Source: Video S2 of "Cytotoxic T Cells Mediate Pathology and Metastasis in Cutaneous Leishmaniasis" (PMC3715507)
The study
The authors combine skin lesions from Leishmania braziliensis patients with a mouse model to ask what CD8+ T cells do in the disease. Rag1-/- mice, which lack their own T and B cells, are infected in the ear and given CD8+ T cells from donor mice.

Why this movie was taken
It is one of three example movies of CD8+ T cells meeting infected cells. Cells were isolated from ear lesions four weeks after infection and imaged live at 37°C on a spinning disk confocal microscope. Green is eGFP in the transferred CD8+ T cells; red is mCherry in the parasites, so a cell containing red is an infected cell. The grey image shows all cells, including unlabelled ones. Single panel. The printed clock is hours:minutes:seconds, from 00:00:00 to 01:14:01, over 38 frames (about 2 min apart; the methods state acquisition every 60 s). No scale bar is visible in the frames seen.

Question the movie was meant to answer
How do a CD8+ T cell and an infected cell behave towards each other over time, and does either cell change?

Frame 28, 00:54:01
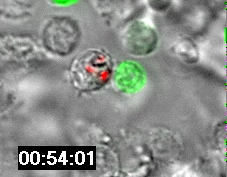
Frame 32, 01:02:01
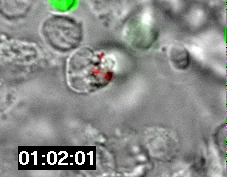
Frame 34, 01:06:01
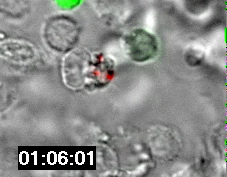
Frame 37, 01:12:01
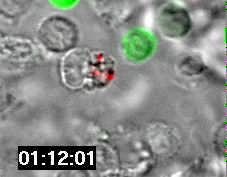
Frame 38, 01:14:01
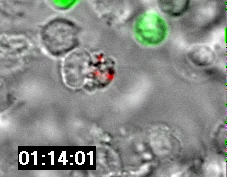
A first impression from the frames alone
The pale lobe has a sharp, septum-like inner boundary and could be a swollen nucleus. Seen: from 64 min a notch and a distinct line separate a smooth oval, with faint inner texture and a complete rim, from the granular part, and this hardly changes for 10 min. Free fluid entry alone would not obviously keep granules out so sharply. Inference: the lobe may be a bleb sealed by a contracted cytoskeletal mass, a swollen nucleus exposed as cytoplasm withdraws, or less likely another cell that lay beneath. The notes considered only a cytoplasmic blister.

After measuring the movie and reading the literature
A reported bleb could be the cell's nucleus
In one filmed cell attacked by a killer T cell, the dying cell splits into a dark parasite-filled part and a pale oval with fixed internal texture; the paper calls the change membrane blebbing, but the oval may hold the nucleus, which this movie cannot prove because no DNA was labelled.

The test that would settle this, a DNA or membrane label, does not exist in these movies, and the one substitute I could run did not support a pre-existing nucleus. The lobe's internal pattern cannot be securely found in the cell before it collapses (0.59-0.71 with inconsistent fits, against 0.49-0.57 at unrelated sites). What follows is therefore a preference, based on one cell.

What is seen: about an hour after a CD8+ T cell settles on an infected cell, and within one two-minute interval, the target divides into a dark granular mass holding all the red parasites and a pale oval. The paper shows the same end state in Fig 4E and calls it membrane blebbing.

The first reader's description is partly right. The oval is real, about 6 x 9 um, and steady from frame 34 to 38. But its inner edge is not a clean septum: thin arcs are clear at the two notches, and the middle is patchy and broken near y 74-76. Nor is it smooth: texture is 4-6 times clear background and repeats at 0.93-0.99 over frames 34-38, although it reorganises between frames 32 and 33 (0.24).

Comparison: in Video S3 the killed infected cell also has a pale oval beside its parasite-holding part. When the outer membrane balloons away the oval remains a separate body, and persists smaller and rounder. The balloon itself is nearly flat (2.5) while the oval is textured (10.9). So 2 of 2 killed cells followed show such an oval, and in 1 of 2 it is shown to be an internal body. Its identity as a nucleus is inferred in both. The S1 ghost blister carries some texture (5.3 against 2.3), so texture alone does not exclude a bleb.

I put the nucleus at 48%, a cytosol-filled bleb at 33%, and a bleb containing the nucleus at 16%. Against the nucleus: none is visible there beforehand, the lobe is about half the former outline, its rim continues the old cell margin, and no second membrane is resolved. 'Swollen' is untested, as is any cause.

Nuclear rounding, dilation and blebbing in dying cells are known. What remains new is small: a caution that one example described as blebbing may be partly nucleus.

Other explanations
R1. Plasma-membrane bleb filled with organelle-poor cytosol, granules held back by a contracted cytoskeletal mass (33%; the paper's word is 'membrane blebs'). For: rim continuous with the earlier margin, sudden onset (within 2 min), incomplete inner barrier, no match to earlier structure. Against: fixed clumpy interior; blisters in S1 and S3 are flatter. But those belong to dead or lysing cells, so a fresh bleb with dense protein is not excluded.
R2. A bleb that also contains the nucleus (16%; two dark-bordered interior zones at frame 32 would fit). Not separable optically.
R3. Another cell that lay beneath (about 2%): no second outline before frame 32, and the rim moves out from the host margin (72 to 62 px).
R4. Focus or display artefact (about 1%): static background does not shift; same shape in 7 frames and in Fig 4E at 01:08.
The reader's argument that fluid entry would not keep granules out so sharply is weak: ghosts in S1 and S3 show fluid blisters that exclude granules.

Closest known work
Nearest for the event: PMC3715507 (source, opened): same cell, called membrane blebs. Left as new: only the question of whether the lobe is nucleus.
Nearest for the biology: PMC6294780 (opened, passages): pyroptotic mouse macrophages with Hoechst; nuclei stay ellipsoid, then round up and condense as membrane integrity is lost. Same: macrophage nuclear shape change in lytic death. Differs: inflammasome trigger, DNA labelled, condensation not swelling. The S3 oval also becomes smaller and rounder after rupture (about 460-470 px2).
PMC11393741 (opened, passages; review): oncosis has a swollen nucleus, clumped chromatin and mainly fluid-filled blebs that rarely hold organelles; both main readings are textbook features.
PMC4109319 (opened, passages): drug-induced oncosis of liver cancer cells, nucleus intact but dilated, with blebbing.
PMC5325592 (opened, passages): follow-up in the leishmaniasis model, CD8 cytotoxicity and NLRP3/IL-1beta; no target-cell morphology in the passages read.
PMC5661895 (opened, passages; review of cytotoxicity in cutaneous leishmaniasis), PMC5814191 and PMC11174527 (opened, passages): none describes this lobe in the passages read.
PMC5458103: title and abstract opening only.

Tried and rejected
Pattern matching of the lobe to the cell before collapse: inconclusive and against a recognisable pre-existing body. My earlier suggestion that cytoplasm retracts towards the T cell's side is withdrawn: parasites were on that side before contact. My earlier statement that blisters are as flat as empty medium is narrowed: true of the S3 ghost, nearly so for the S3 balloon, not for S1 (5.3 against 2.3). Automatic silhouettes hit crop limits and neighbours and were discarded. Traces of lobe and S3 oval are imperfect at notches, so areas are ranges. S3 'blank' texture in a check overlapped passing cells and was replaced in a check. The S3 crop in a check missed the target. Rim ringing, drift and focus jump did not explain the lobe. Searches in checks surfaced no matching case in titles and openings; this is limited to openly licensed papers.

